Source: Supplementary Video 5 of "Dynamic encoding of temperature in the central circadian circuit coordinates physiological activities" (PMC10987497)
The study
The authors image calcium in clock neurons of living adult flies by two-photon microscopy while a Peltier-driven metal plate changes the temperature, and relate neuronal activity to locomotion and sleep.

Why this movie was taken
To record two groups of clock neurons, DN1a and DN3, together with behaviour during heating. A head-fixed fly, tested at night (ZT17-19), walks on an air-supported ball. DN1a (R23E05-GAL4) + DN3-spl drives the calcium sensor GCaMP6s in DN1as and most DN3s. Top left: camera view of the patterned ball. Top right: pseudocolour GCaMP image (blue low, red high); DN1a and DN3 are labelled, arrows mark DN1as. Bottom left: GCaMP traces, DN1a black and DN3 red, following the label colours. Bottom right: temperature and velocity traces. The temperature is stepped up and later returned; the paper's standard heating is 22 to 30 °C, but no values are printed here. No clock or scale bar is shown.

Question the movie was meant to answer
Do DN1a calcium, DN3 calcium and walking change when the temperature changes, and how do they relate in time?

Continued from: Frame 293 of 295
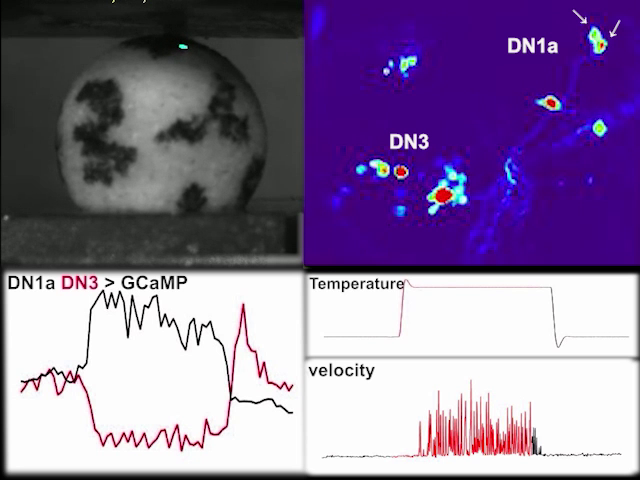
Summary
Temperature reaches the fly's clock network through neurons that respond in opposite directions. No clock is shown, so times are frame numbers. Before heating (frames 1-72) the fly rested and both groups only wandered. Heating, under way by frame 74, raised DN1a calcium almost at once (frame 79), in somata and neurites, while DN3 calcium fell well below baseline by frame 94. Walking began around frames 93-96, on the warm plateau, and became vigorous bouts. DN1a excitation then fluctuated and partly declined (frames 117-209), whereas DN3s stayed suppressed. Walking faded over frames 207-215, just before the plotted cooling (frame 219). DN1a calcium plunged below baseline by about frame 225, and DN3 calcium surged far above baseline, peaking near frame 238 before decaying. By frame 293 the fly rested, with DN3s near baseline and DN1as clearly below. In other work, DN1as are inhibited by cold and excited by heat (PMC12361518) and some DN3s promote sleep (PMC11698076), so warmth probably favours arousal by exciting one group and quieting the other, though causation was not tested.

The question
Yes: all three change, in this one fly. Heating raises DN1a calcium and lowers DN3 calcium (frames 79-94), and walking follows about twenty frames after the temperature step (frames 93-106). Cooling reverses both calcium states, with DN3s overshooting (frames 220-259), while the fly rests. The movie answers clearly for the direction of each response and for calcium preceding walking on heating. It answers only partly for finer timing. The DN3 decline seems to begin just before the step, and walking fades before the plotted cooling. The velocity trace's heated marking also ends about a dozen frames before that cooling, so the panels may be misaligned. Calcium is refreshed only about every four frames, too sparsely to relate to single bursts (frames 106-150). It does not show whether either group drives walking.

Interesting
1. DN3s stay low throughout warmth but surge only transiently when cooled back to the start (frames 224-293). In the companion cooling recording (Supplementary Video 4, another recording), DN3 calcium rises without prior heating and stays high until rewarming, while DN1as fall. Cooling itself can therefore raise DN3 calcium, and prior inhibition is not required. Here the overshoot may come from the brief undershoot, the speed of cooling or an added rebound. Varying heating duration and cooling rate, with no undershoot, would separate these.

2. DN1a calcium declines and fluctuates under constant warmth while DN3s stay suppressed (frames 117-209). DN3 suppression may therefore need more than graded DN1a output, such as a separate heat input. Confidence is low to moderate: an unlabelled soma and the arbor dim with some DN1a dips (frames 117 and 173), so movement or focus contributes, and a low DN1a threshold could suffice. In a companion DN1a heating recording (Supplementary Video 1) the warm plateau shows no clear decline, so adaptation may vary between flies. Silencing DN1as while imaging DN3s during heating, with a calcium-insensitive reference fluorophore, would test this.

3. Two small outer DN3s brighten from frame 96, peak near frame 109, slowly fade and almost vanish after cooling (frame 259), opposite to the group average. They start with walking rather than with the temperature step, and both were visible at frame 1, so they may be movement-linked or slowly heat-activated DN3s, or simply shift in focus. Confidence is low. Single-cell volumetric imaging with subtype-specific drivers, comparing heating with and without walking, would test it.

